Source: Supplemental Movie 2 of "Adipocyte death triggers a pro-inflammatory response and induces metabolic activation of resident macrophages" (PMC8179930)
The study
The authors film living pieces of mouse epididymal white fat kept in culture, and ask how adipose tissue macrophages deal with the lipid left by dead or ruptured adipocytes. Elsewhere in the paper they kill single adipocytes with a laser; this movie belongs to the part without laser injury.

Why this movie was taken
It is one of three examples of macrophage-lipid contact occurring in explants from MacGreen mice (Csf1r-eGFP reporter) fed a high-fat diet. Green is BODIPY 558/568 C12, which stains neutral lipid; red is the macrophages (the reporter is GFP, but it is displayed in red). Orange or yellow suggests overlap of the two colours. Single panel, confocal, with a clock in minutes running from 0 to 5970 (about 4 days); 399 frames, so about 15 min apart if evenly spaced. The scale bar is probably 25 µm, as in the matching figure, but its length is not stated for the movie.

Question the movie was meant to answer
What do macrophages do with the lipid droplets they contact, and do the size, shape or number of the droplets change over time?

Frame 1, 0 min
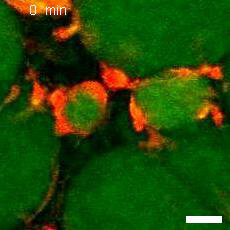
White fat stores triglyceride in adipocytes, each almost filled by one huge lipid droplet, while macrophages live in the narrow spaces between them. In obese fat, when an adipocyte dies, its droplet is too large for one macrophage to engulf, so macrophages typically gather around it in a crown-like structure and are thought to degrade it from outside, taking up the products and becoming lipid-laden. This movie asks what happens to such lipid over four days without laser injury.

At the start, macrophages are already engaged with two lipid bodies much smaller than the surrounding BODIPY-filled adipocytes. Csf1r-reporter-positive cytoplasm wraps most of the smaller, round one, roughly 23 µm across if the bar is 25 µm; a single slice cannot show whether one macrophage has engulfed it or several enclose it. The larger, irregular body has separate macrophages pressed along its margin, an incomplete crown. Its BODIPY signal is somewhat stronger than in neighbouring adipocytes, perhaps because the dye enters exposed lipid more easily, though focal depth could do the same. Both are probably remnants of dead adipocytes, but no death marker confirms this. Where reporter and BODIPY overlap, macrophages may already hold lipid, or lie above or below it.

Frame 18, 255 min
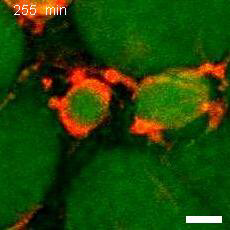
Two macrophage behaviours separate over these four hours: some cells hold on to lipid while others patrol. The Csf1r-positive collar stays on the small round droplet throughout and becomes more even around it. It also extends a process to one side by 165 min and has pulled it back by 210 min, so this is live, actin-driven cytoplasm rather than a static shell. That fits one macrophage stretched around the droplet, but tightly joined neighbours would look similar. The droplet keeps nearly the same diameter, so any lipid breakdown is too slow to see yet.

Around the larger body, contacts are renewed within tens of minutes. Macrophages leave one end by 90 min, cover it again at 120 min and later gather at its lower corner, while others send long processes through the space between adipocytes. By 255 min thin reporter-positive layers overlap its upper margin, perhaps spreading lamellae, or cells above or below this slice. This body has not clearly shrunk either.

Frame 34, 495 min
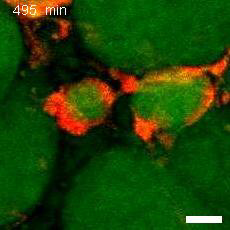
The macrophages are redistributing over lipid they continue to hold, and the larger body is gaining cover. Its far end, away from the small droplet, is largely bare from 300 to 375 min. A thin reporter-positive layer then appears there by 450 min and is a distinct band by 495 min, joining a thicker sheet along the upper margin. This resembles macrophages flattening onto the lipid to widen contact, which in other work supports digestion from outside, though a change in focal level could contribute. The macrophage between the two bodies shortens and stays against the larger one.

Around the small droplet, the collar stays fairly even until about 375 min, then becomes lopsided. By 450 min a gap separates its upper parts, and by 495 min most cytoplasm lies on the side facing the neighbouring adipocyte. This weakens the earlier single-macrophage reading: two or more cells may share the droplet, although one cell shifting its cytoplasm remains possible. Neither lipid body shows convincing loss.

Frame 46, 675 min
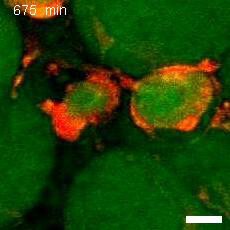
The macrophages now turn the incomplete crown around the larger lipid body into a nearly closed one. The compact macrophage at its lower corner flattens along the underside by 555 min, and from 585 min a thick reporter-positive mass sits further along that side while a thin layer lines the margin facing the small droplet. Either one cell has spread and shifted its bulk, or a neighbour has joined it. The far end is less settled than I suggested: its band is gone by 525 min, returns by 585, thins again, and is broad at 675. Cover there is repeatedly renewed. The body looks rounder but not smaller, perhaps because the macrophages press on it, or because the focal level changed.

Around the small droplet, the collar evens out until about 555 min, then separates into a bulky mass beside the adipocyte and a looser layer opposite, favouring at least two macrophages. Its clear BODIPY centre narrows by 675 min, but overlying cytoplasm could explain this without lipid loss.

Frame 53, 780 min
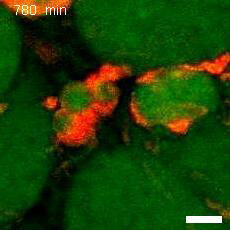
The macrophages around the small lipid body now appear to divide it, the first change in droplet number. Between 675 and 690 min the oval body is drawn out lengthwise. By 705 its BODIPY signal concentrates at one end, and by 720 a reporter-positive bridge separates a dimmer droplet from the main one. By 750 a third droplet lies inside the macrophage mass beside the adipocyte, and all three persist to 780 min. Each time, the new droplet and the main one flank the place where their parent had been, as splitting would leave them; existing droplets moving into this slice remain possible but would not be expected to show that pattern. A large oil droplet resists splitting because division adds surface, so the macrophages are probably squeezing or pinching it with actomyosin, which would create more surface for lipases. Division is not proof of digestion: the main droplet is only slightly smaller, about what shedding two droplets of 10 to 12 µm would cost a body of 22 µm (if the bar is 25 µm). One side now has little visible reporter cover.

At the larger body, the process linking it to the small cluster is lost by 750 min, and the nearly closed crown reopens at the far end, so that closure was temporary.

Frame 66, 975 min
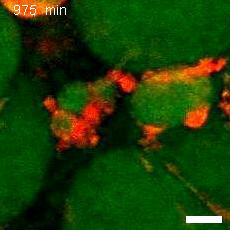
The macrophages hold the small droplets as separate bodies while at least one shifts toward the larger lipid body. All three droplets persist to 975 min, so the separation is not a brief deformation, although their common origin remains unproven. The one beside the adipocyte has a reporter-positive ring by 915 min, as expected if a macrophage has engulfed it. The main droplet has not clearly shrunk and remains largely uncovered on one side.

The macrophage above this cluster rounds up by 810 min, extends a thin process to the larger body by 840 to 870, then draws its cell body across to that margin by 945. This probe-then-follow sequence suggests adhesion and traction, perhaps guided by lipid or signals from macrophages already there.

At the larger body, the crown nearly closes again by 840 min. A long process from the cleft between adipocytes joins its underside at 915, then disconnects by 945. By 975 the facing layer is gone, through retraction or a focal shift, leaving compact macrophages below.

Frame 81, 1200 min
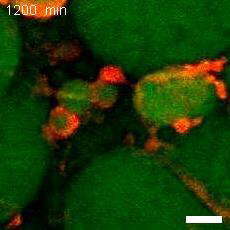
The macrophages now hold the two smaller droplets in separate shells. Until 1080 min a bulky reporter-positive mass links them beneath the main droplet; by 1125 that bridge is gone, through retraction, departure or movement out of the slice. Each droplet then sits in its own Csf1r-positive ring, the one nearer the larger body newly completed. Centres of roughly 10 µm, if the bar is 25 µm, are small enough for one macrophage to engulf, so these may be lipid-laden cells, though a single slice cannot prove internalisation.

On the main droplet, a reporter-overlapping layer appears by 1080 and becomes a band across it by 1125, persisting to 1200. This could be a macrophage process starting another division, or simply a fold or overlapping droplets.

The macrophage I described moving to the larger body has rounded up beside the newly ringed droplet, so that shift was temporary. The larger body's facing layer returns by 1050, without clear shrinkage.

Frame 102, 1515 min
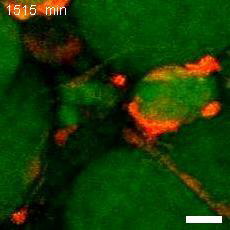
The macrophages loosen their hold on the small droplets while strengthening contact with the larger lipid body. The ring on the droplet beside the adipocyte is lost between 1260 and 1305 min, and by 1350 a droplet in nearly the same place lies bare, with only a small reporter-positive remnant below it. The other ring fades by 1470, leaving irregular BODIPY bodies that touch or partly coalesce by 1515. This weakens my suggestion of lipid-laden cells: the macrophages may only have wrapped the droplets and then withdrawn, though cell death, lipid release or a focal shift could look similar. The band across the main droplet is gone by 1260, so it led to no visible second division.

At the larger body, a cleft macrophage's process joins the facing layer at 1260, loses height by 1350, then extends back up that margin by 1470. Within 45 min a thick crescent spans this corner and the underside, probably as the compact macrophage there spreads or fuses visually with its neighbour. The body has not clearly shrunk.

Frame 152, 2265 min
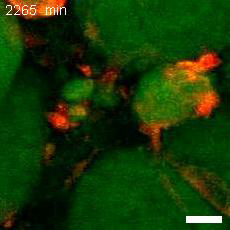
The macrophages keep exchanging contacts on the larger lipid body and return to the small droplets they had left. By 1635 min a reporter-positive layer runs from the lower corner over the top to the far end, leaving part of the underside open. The far-end macrophage then withdraws, reaching the edge of view by 2010 and lost by 2070. A different cell probably takes its place: the macrophage at the lower corner spreads along the underside by 2055, and a broad cell body reaches the far end by 2085, leaving a small reporter-positive piece at the corner. That is some 30 µm in 45 min if the bar is 25 µm, far faster than most crawling here, so two cells trading places in this slice is also possible. By 2265 the layer facing the small droplets is gone and the underside contact has thinned to a cap with a stalk into the cleft. The lipid body has not clearly shrunk, so long contact does not yet equal measurable digestion.

The small droplets round up into distinct bodies, so the merging I suspected at 1515 min did not last. The main one is now about 18 µm across, against 22 before the macrophages let go, through reshaping, lipid loss or a focal shift. A reporter-overlapping streak, apparently continuous with a thin strand from the adipocyte side, lies across it until about 2010 without dividing it. From 2055 to 2070 a macrophage slides down the adipocyte's edge to join the one already beside the lowest droplet. Reporter over that droplet's BODIPY rises at 2070 and again by 2175, suggesting renewed wrapping or uptake, though overlying cytoplasm is possible.

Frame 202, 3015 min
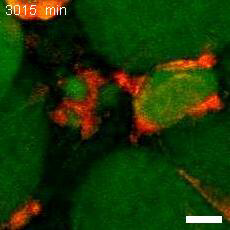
The macrophages follow through on the renewed wrapping of the lowest small droplet, and another macrophage comes into contact with the larger lipid body. By 2520 min reporter-positive cytoplasm spreads from beside the lowest droplet up the main droplet's flank, and from 2640 to 2895 a thick mass encloses the lowest one. By 3015 this mass has become branched and opens below, so enclosure is again reversible. The main droplet becomes rounder and narrows only a little, from roughly 18 to 16 µm if the bar is 25 µm. This slow change could be lipid removal or rounding up, but cytoplasm covering its edge or a focal shift could account for it. The third droplet stays dim, largely bare and about 16 µm across.

At the larger body, macrophages rebuild the facing layer by 2445. From 2730 a rounded macrophage appears between the two lipid bodies; it switches between rounded and drawn-out shapes, is fixed to the near upper corner by 2835, and at 2895 extends a process down beside the third droplet. It may have crawled in or risen into this slice. By 3015 separate cells occupy the body's corners. The cleft process reconnects at 2520 and 2895, so the stalk into the cleft is one phase of repeated contact. The upper macrophage flattens along its margin, without clear lipid loss there.

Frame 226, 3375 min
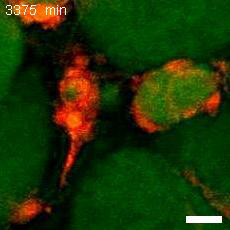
The macrophages close in on the small droplets again, and the cluster now looks like one compact, lipid-filled unit. Reporter-positive cytoplasm thickens beside the main and lowest droplets by 3255 min. By 3375 it covers nearly all of the main droplet, leaving a BODIPY core of about 8 µm if the bar is 25 µm, while strong reporter-BODIPY overlap marks the lowest one. This fits engulfment, but the surrounding overlap means the core's narrowing is probably largely cytoplasm, not lipid loss. The mass also probes the cleft twice: a process reaches down it at 3225, is beaded at 3255 and has withdrawn or left the slice by 3300, and a second one becomes a continuous tail between 3330 and 3375. The third droplet is overlapped from 3060 to about 3315, most strongly from 3135 to 3195, beside a macrophage reaching from the larger body. It is bare again by 3330 and still about 16 µm across, so some four hours of contact took no measurable lipid from it.

On the larger body, oval contours come and go at 3090 and 3150, and from 3225 a reporter-overlapping seam keeps re-forming until it separates two lobes at 3375. This may be macrophages starting to divide it, or a process or fold lying across it. The upper macrophage gathers along its margin, while the cell facing the cluster largely withdraws.

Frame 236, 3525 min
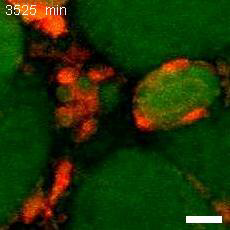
One macrophage leaves the small-droplet cluster, and the lipid it leaves behind appears to divide again. The cleft tail was a leading process: by 3405 min a thick cell body has moved into it, by 3420 it has nearly detached, and it then crawls on to meet another macrophage. As it goes, the strong reporter overlap on the lowest droplet drops, so much of that signal was probably cytoplasm lying over it rather than ingested lipid.

The main droplet's core reappears at about 12 µm, if the bar is 25 µm, confirming that its narrowing was mostly cover. Reporter-positive cytoplasm then crosses it by 3480, a small BODIPY body emerges beside it at 3495, and two separated droplets are clear by 3525. This fits macrophages pinching the lipid apart, though a hidden droplet entering the slice is possible. The third stays bare.

On the larger body, the seam gives way to oval contours, so it was not a completed division. A cluster process reaches toward it from 3405 to 3450, then shortens, and the far-end macrophage slides along its underside.

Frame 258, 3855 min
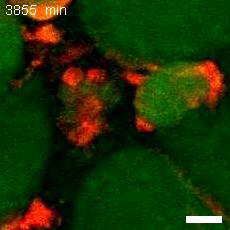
The macrophages now deform the larger lipid body repeatedly without visibly dividing it. At 3630 min a reporter-overlapping seam crosses it between macrophages on opposite margins, with a notch in the underside, but by 3690 the seam is gone and the upper cell has flattened. A smaller lobe is marked off beside the corner macrophage at 3750 and fades by 3855, when a thick crescent and thin reporter layer cup another lobe at the far end. The notches make this more than a fold lying on top, so the 3375 min seam was probably an earlier attempt. Macrophages may be cupping and squeezing off small portions, with surface tension rounding the oil back when they relax; focal shifts could contribute. Clear lipid loss is still not shown.

In the small cluster, the division at 3525 holds. The two bodies stay on either side of a ridge of macrophage cytoplasm to 3855, and with the lowest and third droplets they make at least four dim BODIPY bodies, though reporter blurs some of their borders. Two rounded macrophages sit above them while others gather at the cluster's lower end. The departed macrophage packs against its neighbour in the cleft and does not return in this interval.

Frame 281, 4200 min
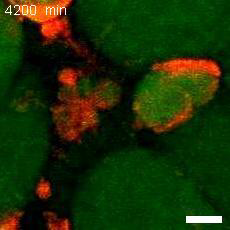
The macrophages first rebuild a near-complete crown on the larger lipid body, then push into it from the underside. The lobe cupped at 3855 min is not cut off. Instead, a thin reporter-positive layer spreads along most margins by 3915 and runs almost around the body at 4020. From 4140 the cytoplasm gathers into a thick crescent along the top and a lower band, which by 4200 curves inward from a notch and outlines the lobe facing the small cluster. This is probably another pinching attempt, at a new site; the lobes still touch, and lipid loss is not evident.

In the cluster, one of two rounded macrophages disappears as a compact body by 4080, while reporter spreads over the long-bare third droplet and edges it by 4200. That cell has probably flattened onto it, though a focal shift is possible.

The cleft macrophages separate, and a small reporter-positive body moves back toward the cluster, so my "does not return" was premature, if this is the departed cell.

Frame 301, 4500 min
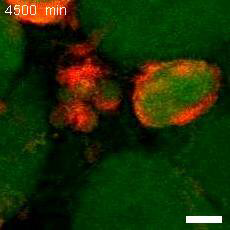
A new macrophage joins the small cluster, and the crown on the larger lipid body nearly closes again without dividing it. A process already pointed from the neighbouring reporter-rich structure at 4200 min. The cell body stretches along it by 4245, and by 4305 the link is largely gone and reporter has thickened at the cluster's top, consistent with probe-then-follow crawling. It spreads around the droplets, and by 4500 the cluster resolves into rounded, partly overlapped units. The droplet nearest the larger body stays cupped from below.

On the larger body, the inward band vanishes by 4305 and a second notch at 4350 is brief, so this pinching attempt also failed. The upper macrophage appears to slide around the far end to the underside. A process beside the cluster touches the near corner at 4395, and a thick facing layer follows by 4500, perhaps from that cell. Lipid loss is still not evident.

The small cleft body I read as returning retreats instead, leaving the view or slice by about 4350.

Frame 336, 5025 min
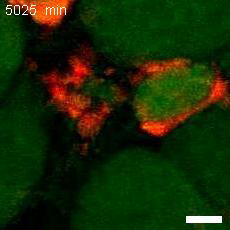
Another macrophage appears to join the small cluster, while those on the larger lipid body twice bring the crown almost full circle but still pinch nothing off. The newcomer is a small reporter-positive body at the edge of the neighbouring adipocyte. It moves along that cell from 4680 min, stands just outside the cluster by 4935, and by 5025 has apparently merged into a strand linking the upper and lower macrophages. That is roughly 5 µm per hour if the bar is 25 µm, slow crawling, though another small body nearby at 4845 makes its identity uncertain.

The cup on the droplet nearest the larger body thickens until 4770 and then opens. By 4935 reporter lies between that droplet and the larger body, perhaps a bridging process, but by 5025 the gap is largely clear. The droplets are now dim and irregular, from deformation, lipid loss or a focal shift.

On the larger body, macrophages line nearly the whole margin at 4695 and again at 4995. Between these, lobes are repeatedly outlined: a notched one at 4590, a small ringed one at the far end at 4635, another near the corner facing the cluster at 4965. Each fades within about an hour and none separates. By 5025 the underside macrophage stretches from the near corner beyond the far end, and the crown has reopened on the side facing the cluster, without clear lipid loss.

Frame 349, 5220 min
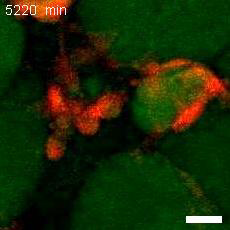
The macrophages now pull the small droplets into a reporter-rich mass while covering more of the larger body's far half. In the cluster, cytoplasm spreads over the side facing the larger body by 5055 min and arches over a small BODIPY droplet at 5085. Reporter largely covers that droplet by 5160 and still overlaps it at 5220. A neighbouring rounded unit shows a reporter rim around weak BODIPY at 5130, which fits wrapping or engulfment, though overlying cytoplasm remains possible. The upper macrophage fades by 5130, leaving a dim central droplet largely bare. By 5220 a rounded body sits below the cluster on a faint stalk, perhaps a process extending out or a cell arriving along the adipocyte.

On the larger body, the underside macrophage shortens by 5085, exposing the near corner, then slides toward the far end. Reporter spreads across the lipid from 5130, and by 5220 macrophages surround a rounded far-end lobe. This is probably renewed cupping, at a site where earlier attempts failed; the lobe has not separated, and covered BODIPY is not evidence of lipid loss.

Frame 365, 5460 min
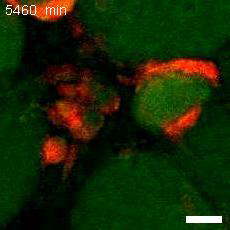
The macrophages let go of the far-end lobe of the larger lipid body and settle into two opposing contacts. The lobe's outline is gone by 5265 min, so this cupping failed too. A thick reporter-positive band then stays along the top while the underside cell shortens into a compact pad, leaving the side facing the cluster and much of the far end bare. The lipid is again one smooth body without clear loss, probably because its surface tension restores the shape once the macrophages relax.

In the cluster, the covered droplet nearest the larger body reopens: its overlapping reporter shrinks to a crescent by 5340, exposing dim BODIPY, so cover is again not proof of ingestion. By 5460 another small droplet sits in a partial ring, suggesting renewed wrapping.

The rounded body below loses its strand to the cluster by about 5340 and stays nearly in place, roughly 15 µm across if the bar is 25 µm, so it is probably a whole macrophage rather than a process tip. By 5460 a process beside it points down the cleft, perhaps its own.

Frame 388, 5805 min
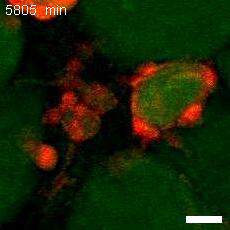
The macrophages rebuild the larger lipid body's crown to its most complete state in many hours. The upper macrophage swings thick cytoplasm around the far end to meet the underside cell by 5580 min, then that bridge thins. Reporter spreads along the underside by 5640, and by 5685 two separate masses sit there. Either a macrophage has arrived from the cleft below, where faint processes appear, or the underside cytoplasm belonged to two cells; macrophage division is possible but not shown. By 5805 four compact masses occupy the corners, joined by thin layers. This wider contact could support digestion from outside, but lipid loss is still not evident.

In the cluster, reporter-positive rims enclose several dim BODIPY cores, more evenly than before, consistent with lipid-laden macrophages, though overlying cytoplasm remains possible.

The process beside the rounded cell thickens into a separate body down the cleft by 5685 to 5745, so it probably belongs to another macrophage, not the rounded one as I suggested.

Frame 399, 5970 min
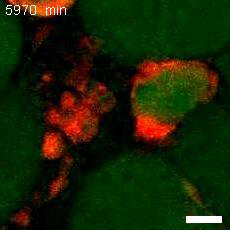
The crown on the larger lipid body closes almost completely, then reopens as its macrophages regroup. By 5835 min the far-end and underside masses form one thick band. The far end is exposed by 5865, and by 5910 the underside cell's bulk slides toward the corner macrophage. By 5940 they look like one mass, packed or overlapping rather than demonstrably fused. A crescent stays at the far end, perhaps a separate cell, and by 5970 a notch indents the bare underside between them. No lobe has separated.

The cluster's rimmed, dim BODIPY units persist. The rounded macrophage reaches its edge by about 5910, and a cleft macrophage links to it by 5970. An upper process leaves a small isolated body, perhaps a fragment or a process crossing the slice.

Over four days, one small lipid body has given way to several smaller, dimmer units, probably through macrophage remodelling and perhaps uptake. The larger one was repeatedly deformed but not lastingly divided or clearly consumed.

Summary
Adipose macrophages crawl between adipocytes, spread over lipid bodies and repeatedly reshape their contacts. Both bodies here are probably remnants of dead adipocytes, although no marker confirms death. At 0 min, Csf1r-positive cytoplasm surrounds most of the smaller body, while an incomplete crown lines the larger one. From 675 to 780 min the smaller body elongates, a reporter-positive bridge crosses it, and three droplets result, probably through actomyosin pinching. Macrophages then wrap, release and rewrap these droplets. At 3375 min they almost hide the main one, but much of it reappears by 3525 as one cell leaves, so cover was not consumption. By then it has apparently divided again, and at least four dim bodies persist to 3855. By 4500 min a newcomer has joined the cluster, which ends at 5970 min as several rimmed, dim units. The larger body's crown nearly closes many times (675, 4020, 4500, 4995 and 5835 min among them) and reopens each time. Brief contours appear on it from about 2085 min and stronger seams and notches from 3225, but no lobe lastingly separates.

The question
Partly. Macrophages wrap, deform and probably divide the smaller lipid body: the clearest evidence is one droplet at 0 min, the sequence from 690 to 780 min, three droplets persisting at 975 and at least four from 3525 to 3855. At each apparent division the products flank the parent's former place, which favours splitting over droplets drifting into focus. The main droplet stays near 22 µm until about 1365 min, is about 18 µm by 1600 and about 16 µm by 3015 (if the bar is 25 µm). The larger body changes shape repeatedly (3375, 3630, 4200 min) without lasting division; its outline, crown included, stays near 2,000 µm² and its BODIPY stays about 1.3 times that of neighbouring adipocytes, both fading by over 40 per cent. So no loss of its lipid is detectable. By contrast, in the companion Movie 1 a droplet that macrophages contact falls from about 19 to 3 µm over some 36 hours, so consumption is easy to see when it happens. Uptake and digestion are not demonstrated here. The small droplets do dim relative to adipocytes, but thin lipid, overlying cytoplasm and focus could cause that, one slice cannot give lipid volume, and overlap does not prove ingestion.

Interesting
1. Macrophages apparently divided the roughly 23 µm body but not the one about 55 µm long (if the bar is 25 µm). Later work puts the limit for macrophage phagocytosis near 25 µm [PMC12848297], so size may matter. Yet in the companion Movie 3 a thickly crowned body of similar overall size shrinks and breaks up by about day five, so thicker or longer cover, or the state of the lipid surface, may matter as much; the larger body here could even be a living adipocyte. Low confidence, with one example each. Test: graded droplets in 3D, myosin or ROCK inhibition, perilipin and death markers.

2. Macrophages arrive, leave and exchange places, so a crown may be a changing population sharing one lipid source. Contact turnover is well supported; cell identities are moderately so. Digestion from outside uses sealed acidic compartments at the contact [PMC4878183], which frequent detachment might interrupt. Test: photoconvert single macrophages and track them, relate contact duration to acidification, then block candidate chemokine receptors.

3. Dim BODIPY cores in reporter-positive rims could be engulfed remnant lipid or lipid the macrophages stored themselves, since BODIPY C12 is a fatty-acid analogue that living cells can esterify into lipid droplets [PMC4849650]. Low confidence. Test: prelabel adipocyte lipid, image full volumes, stain lysosomes, and inhibit lysosomal acid lipase or triglyceride synthesis.

